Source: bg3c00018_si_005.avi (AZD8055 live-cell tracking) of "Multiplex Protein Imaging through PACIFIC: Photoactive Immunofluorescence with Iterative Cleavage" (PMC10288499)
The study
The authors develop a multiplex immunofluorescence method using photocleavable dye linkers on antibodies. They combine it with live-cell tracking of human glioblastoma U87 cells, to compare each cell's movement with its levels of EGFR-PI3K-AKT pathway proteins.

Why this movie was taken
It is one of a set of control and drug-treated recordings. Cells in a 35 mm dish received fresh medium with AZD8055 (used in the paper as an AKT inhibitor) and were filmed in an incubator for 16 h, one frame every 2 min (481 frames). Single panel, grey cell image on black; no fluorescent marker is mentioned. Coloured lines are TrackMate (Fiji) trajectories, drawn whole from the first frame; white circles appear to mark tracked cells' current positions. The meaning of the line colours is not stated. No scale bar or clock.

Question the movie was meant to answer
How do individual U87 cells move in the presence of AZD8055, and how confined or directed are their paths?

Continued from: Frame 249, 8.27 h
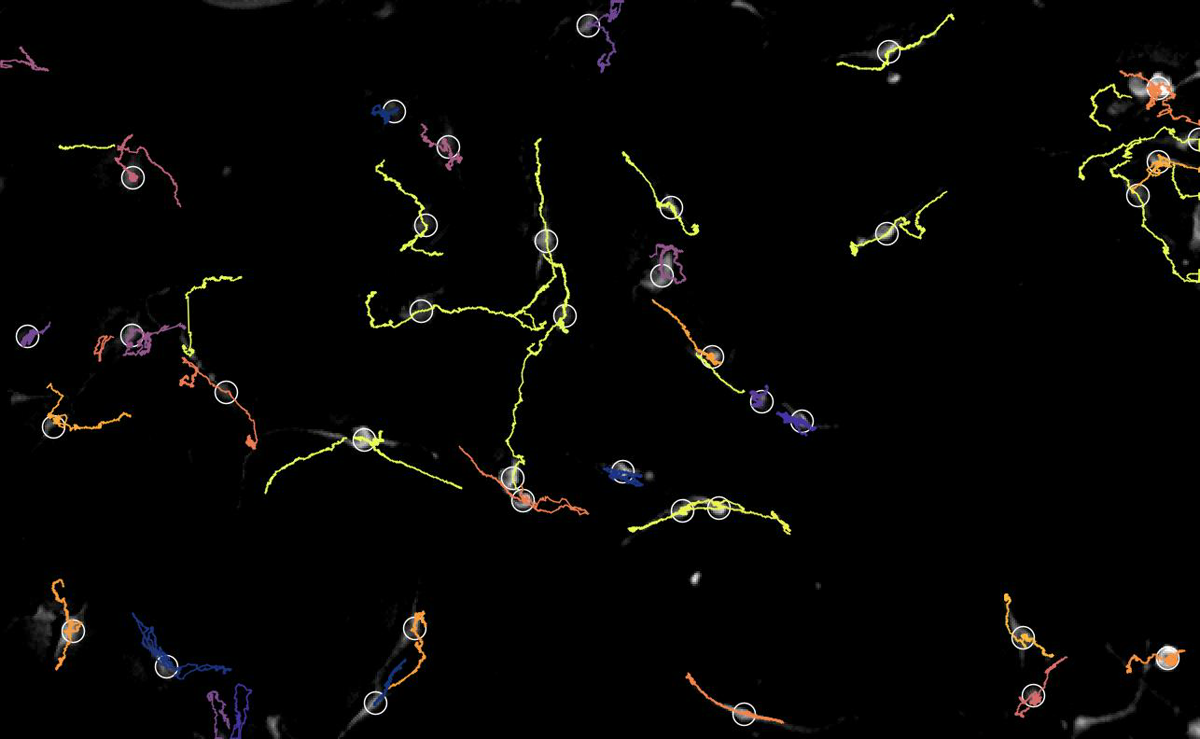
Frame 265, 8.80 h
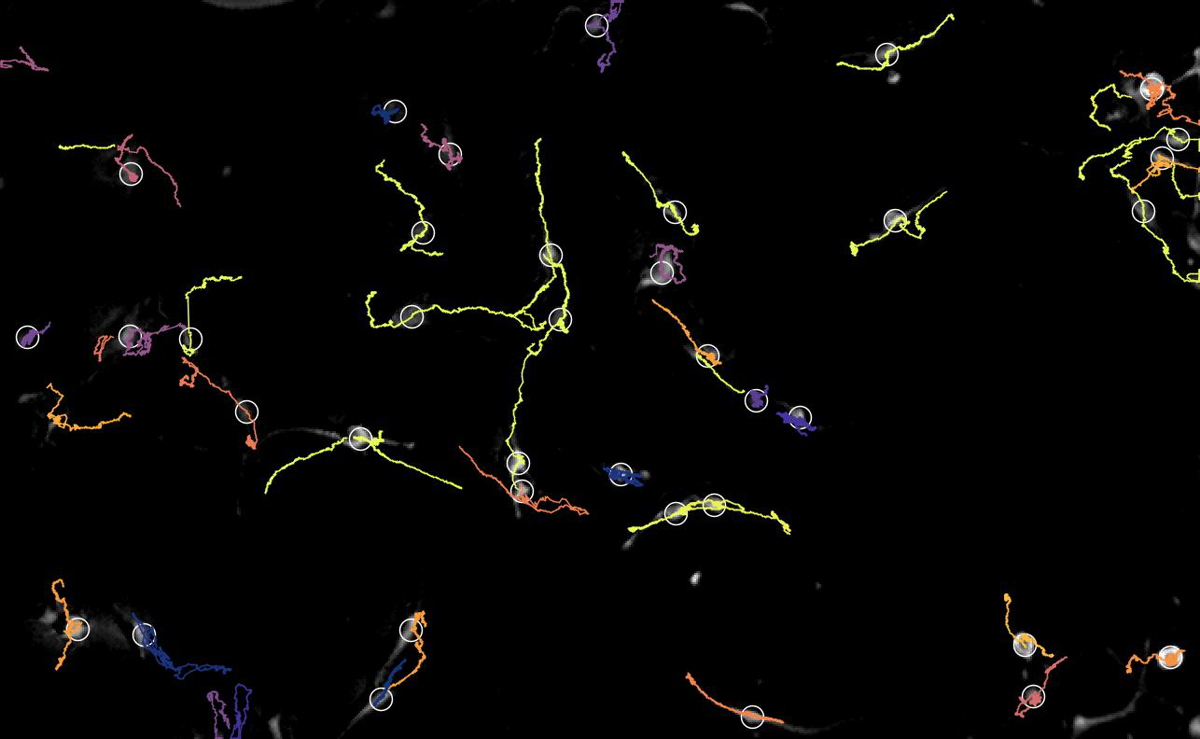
Near one lower corner, a cell spreads while its neighbour crawls toward it. From about 8.5 h a broad, faint sheet extends from the first cell into the gap, probably a thin lamella pushed out by branched actin, while its body barely moves. The neighbour had already begun backing along its old path and covers over one body width by 8.80 h, developing a short tail consistent with slow rear release. They may be responding to a shared cue or to contact, but the sheet is too dim to show whether they touch.

At the opposite lower corner, a cell withdraws its long processes and becomes a bright, compact disc by about 8.6 h, beside the cell that had already rounded. Both look ready to divide, though neither has split.

The presumed daughters below the centre shift together by about half a body width. The leading one spreads a faint lamella ahead and the other puts out a short process behind, so opposed fronts may be starting while they remain close.

The elongated cell stays stretched and almost stationary, supporting balanced traction at its two ends. Another cell advances about one body width on a steady heading.

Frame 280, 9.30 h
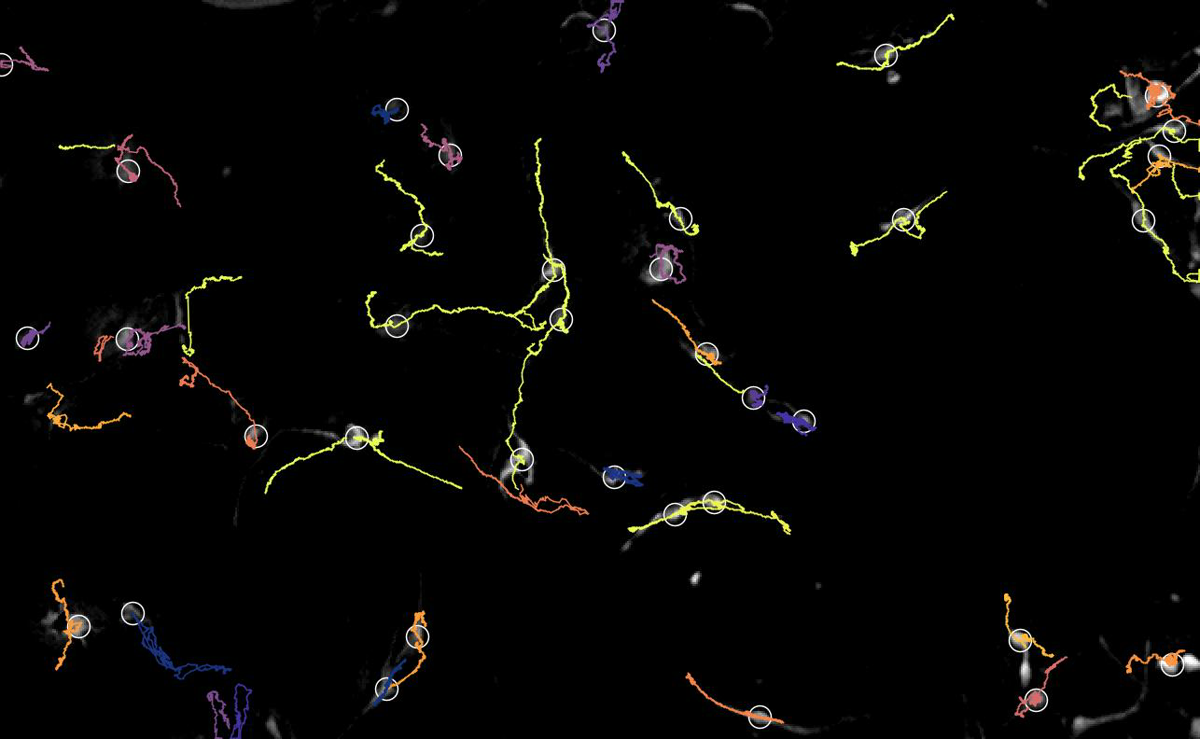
The two rounded cells at the lower corner divide almost together. The one nearer the corner shows a dark band across its disc at 8.83 h and is two bright bodies by about 9.1 h. The other elongates at 8.87 h as a second body emerges on one side; by 9.30 h that body has drawn away toward a neighbour on a thin bridge. Rounding, a single cleft and a bridge are what cytokinesis should give, so the bright extensions here are probably daughters rather than new fronts. Their closeness in time may be chance.

In the close pair beneath the centre, one tracked position is lost from about 8.9 h as bright, curved edges spread around a dimmer middle. This looks like daughters flattening over each other, rather than fusion or death.

The cell that parted from its neighbour near 7.2 h advances about one body width, leaving a faint patch that fades behind it, consistent with rear detachment. At the first corner, the broad sheet largely disappears although the neighbour shifts farther; no stable contact is evident. The elongated cell stays in place and loses the process on one side, so it may be starting to round up.

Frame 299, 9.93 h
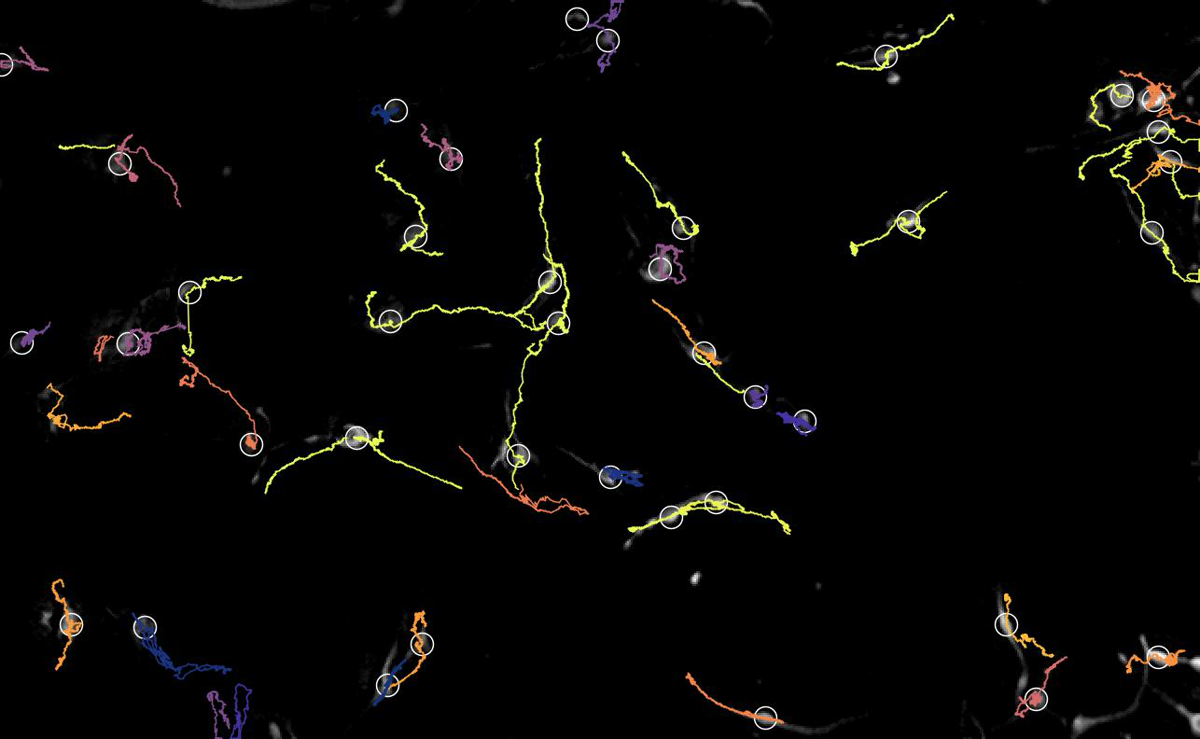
The presumed daughters at the lower corner pull apart. One pair stays joined by a long, thin bridge as one sister stretches and moves almost a body width away while the bright sister sinks toward a neighbour and dims, probably flattening. In the other pair, one sister moves back from the edge, away from its twin, and sharpens several branching processes, suggesting unresolved competition between fronts. A thin link that outlasts the split by about an hour fits a midbody bridge or retraction fibres, and opposite headings would help to break it.

In the crowded group, the flattened sister beside the bright round cell draws in to a compact body and is tracked from about 9.73 h, while the other dims. This supports the division read from their cleft, as the second body had lain there since.

The elongated cell below and to one side of the centre is still stationary, but its remaining process thins to faint strands and its body becomes compact and bright. Equal traction at two ends no longer explains its stillness; rounding before mitosis is now more likely.

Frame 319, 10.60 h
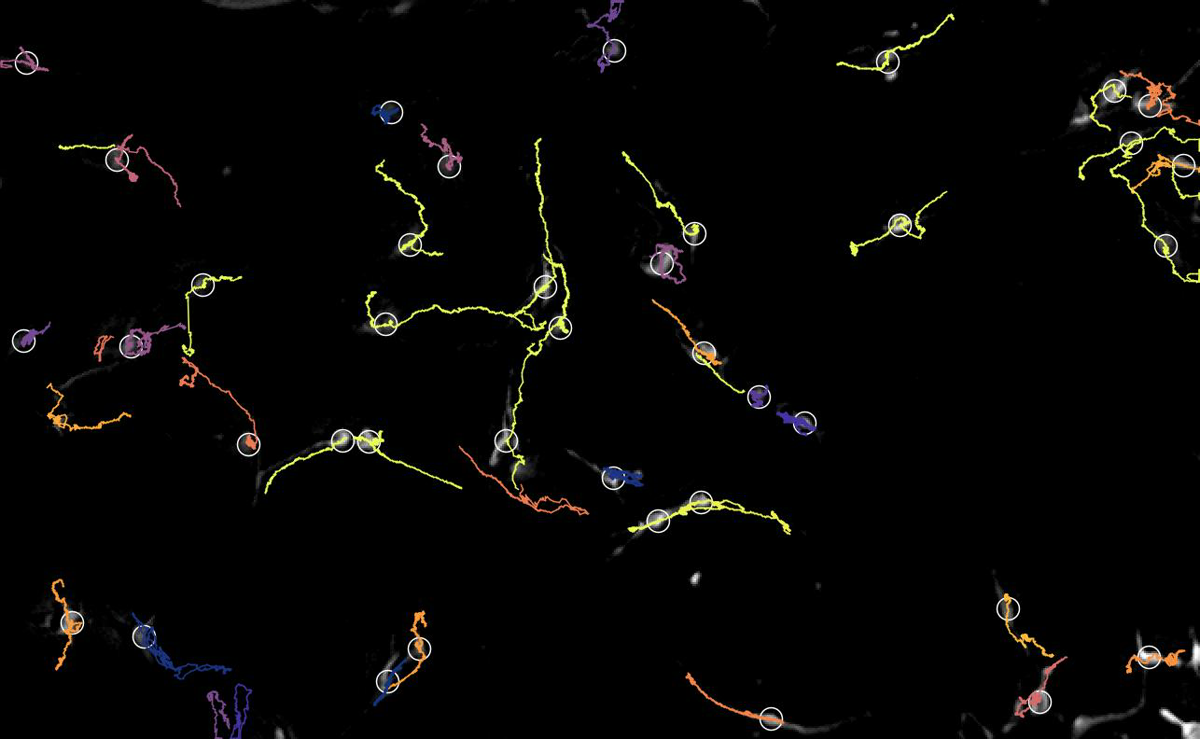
The long-stalled elongated cell below and to one side of the centre probably divides. Its body is compact and bright by about 10 h; between 10.13 and 10.17 h a dark cleft cuts it into two similar bright bodies, tracked separately from 10.40 h and drawing apart. Its earlier stall therefore ended in rounding rather than in one end winning. Chromosomes are unseen, but the abrupt split of one body matches the earlier divisions.

The crowded group loosens as its members move apart. A dim cell at its outer edge, not tracked, spreads a fan that brightens from about 10.2 h and narrows toward a point facing open substrate. Below it, one cell crawls outward by over a body width while a neighbour shifts the other way. Contact inhibition could bias these fronts, although the contacts themselves are not resolved.

Near the lower corner, the stretched daughter takes its step: the bridge to its sister has faded by about 10.4 h, and its body advances by over half a width with a process ahead, as expected once the link stops holding it.

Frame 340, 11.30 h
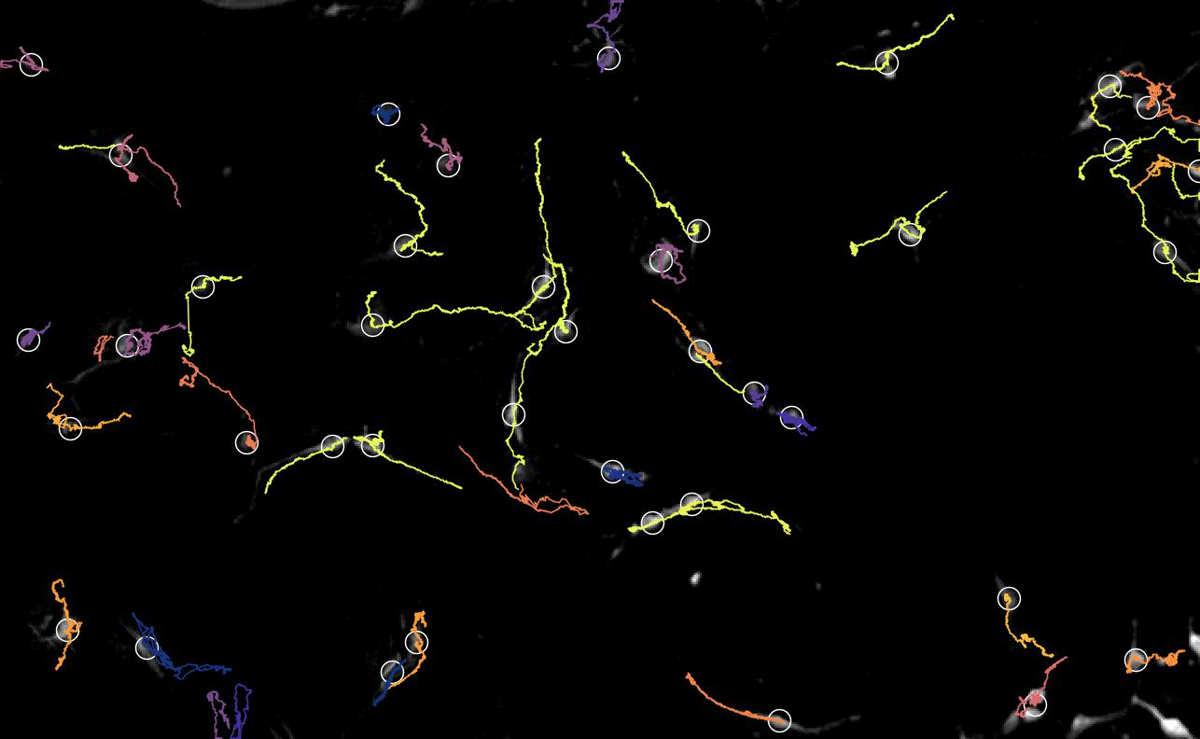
A presumed daughter below the centre resolves a two-ended shape into travel, and loss of its rear appears to set the timing. At 10.60 h it has a long process along its heading and a bright, blunt arm on the other side. The body hardly moves until about 10.73 h. The arm then shortens, is mostly gone by 10.93 h, and the body advances by about one width by 11.30 h, with the process still ahead. Rear adhesions probably let go under myosin tension, leaving the opposite front to pull unopposed. The faint, textured patch behind lies where its sister was last tracked, so it may be the flattened sister.

Near the lower corner, another cell divides in the same way as before: a compact disc by about 10.7 h, it shows two bright lobes from 10.90 h that pull apart along a new axis.

The pair that split near 10.17 h draws apart by about half a width as one member extends a long process outward. In the crowded group, two bodies again shift in opposite directions, while the fan-shaped cell at the outer edge stays nearly in place.

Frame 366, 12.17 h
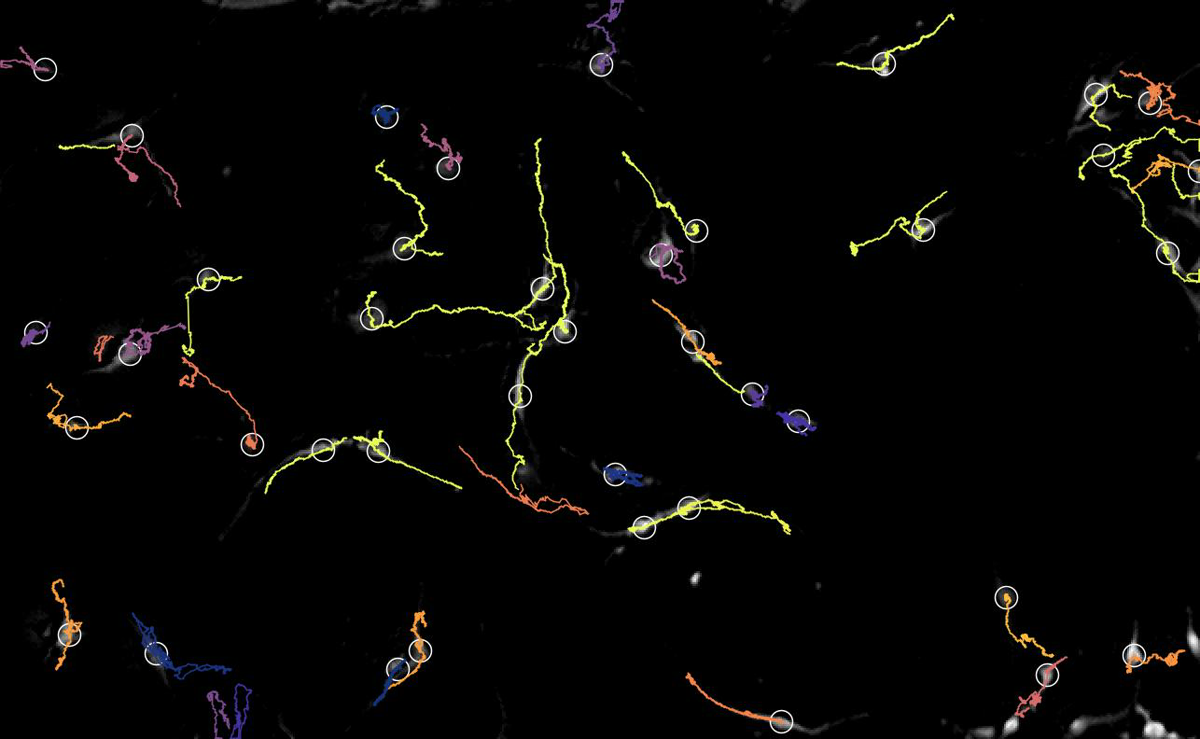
The latest presumed daughters near the lower corner crawl apart in opposite directions, each by over one body width, with elongated bodies in line. They travel within an hour of their split, so adhesions and fronts are rebuilt quickly.

At the edge of the crowded group, a tracked cell creeps outward by well over half a width along a process of its own, at a nearly steady pace. The fan-shaped cell beside it does not follow: it thins to a narrow streak with little displacement. A groupmate moves outward too, so dispersal continues.

The travelling daughter below the centre keeps its heading after losing its rear arm, advancing nearly another width. The faint patch it left stays put, as a flattened sister or an unrelated untracked cell would, and unlike a retraction fibre.

The pair beside it separates further as one member's process lengthens and thins, drawing its body only slightly. Conversely, a confined cell near the opposite edge loses its long process, and a diffuse sheet and then a shorter process follow with little displacement. Repolarisation thus still continues late in treatment.

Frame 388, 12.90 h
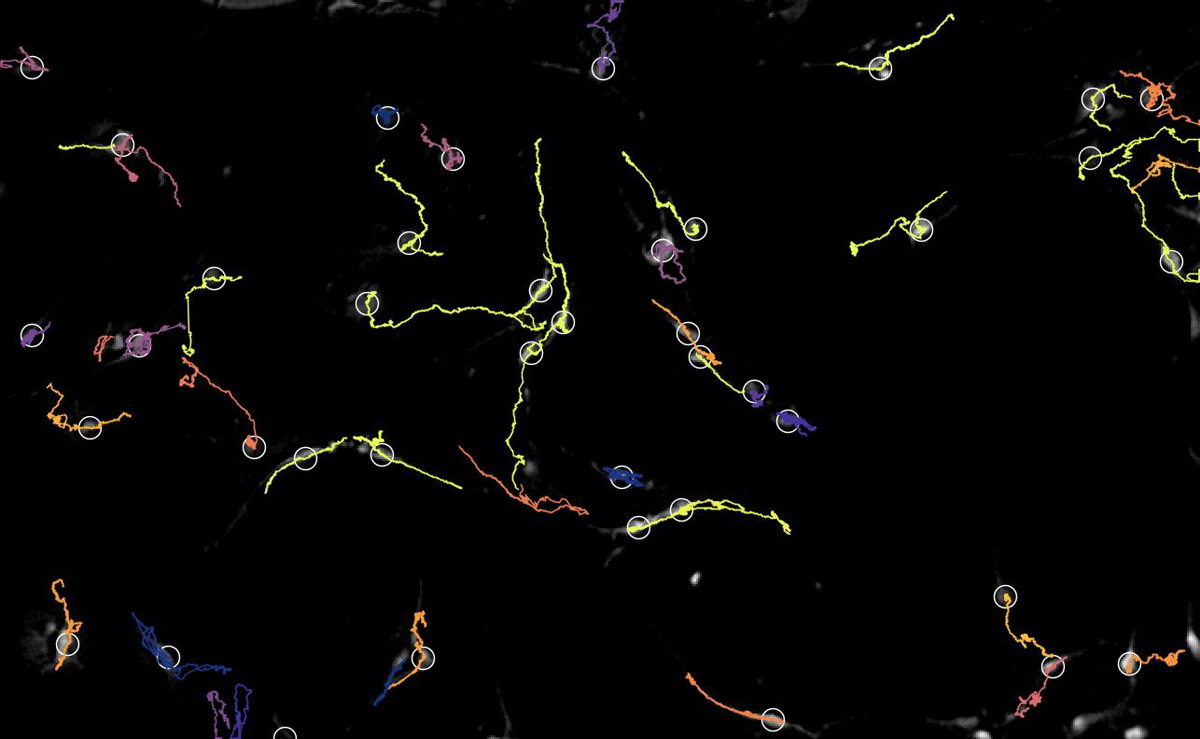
The travelling daughter below the centre carries its body up into its own leading process, then stops beside the central neighbours. It accelerates after about 12.3 h, covering well over a body width by 12.67 h, then barely moves. The bright process ahead shortens as the body catches up, leaving a faint tail, consistent with front adhesions anchoring while myosin pulls the body and rear forward. Stopping here fits contact inhibition, with new contacts suppressing Rac-driven protrusion, but contact is not resolved.

The close pair to one side draws farther apart, as the member with the long process now moves steadily outward along it. Near the lower edge, a confined cell spreads a broad, patchy sheet with little displacement.

Beyond the central group, one tracked position becomes two from about 12.4 h: the first moves ahead while a second bright body is left where the cell had been. The cell had been a single compact body and then a stretched one, so division is plausible, but without clear rounding or a sharp cleft it is not shown.

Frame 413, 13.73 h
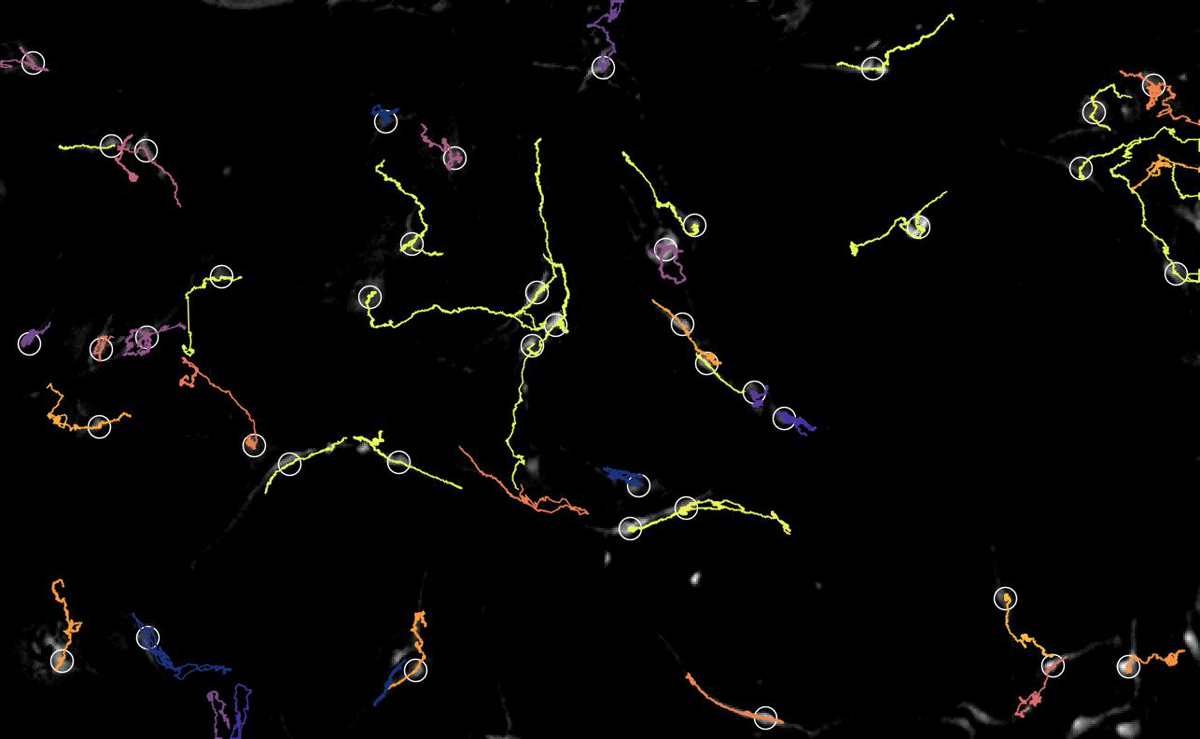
The close pair below the centre now separates from both sides. The member with the long process creeps steadily along it. Its partner hardly moves until about 13.2 h, then crawls the opposite way, and the gap grows by over one body width. Opposed fronts in daughters could drive this, as could repulsion. A bright patch stays between them, perhaps retained rear material or an untracked cell.

Higher up, a compact, bright cell with a broad sheet to one side is cut by a dark cleft at 13.17 h, and two bodies are steadily tracked from about 13.4 h. The abrupt cleft resembles the earlier divisions, but the sheet persists beside it, so rounding was incomplete. An isolated cell farther across also becomes compact and bright from about 13.2 h.

Near the lower corner, a confined cell reverses again. A faint band, probably thin lamella, appears between it and its patchy, spread neighbour at 13.17-13.33 h, then fades as the body backs off by about one width along old paths. Contact-triggered retreat is plausible.

The central neighbours stay clustered, so stopping there has not led to the repolarisation away expected of full contact inhibition.

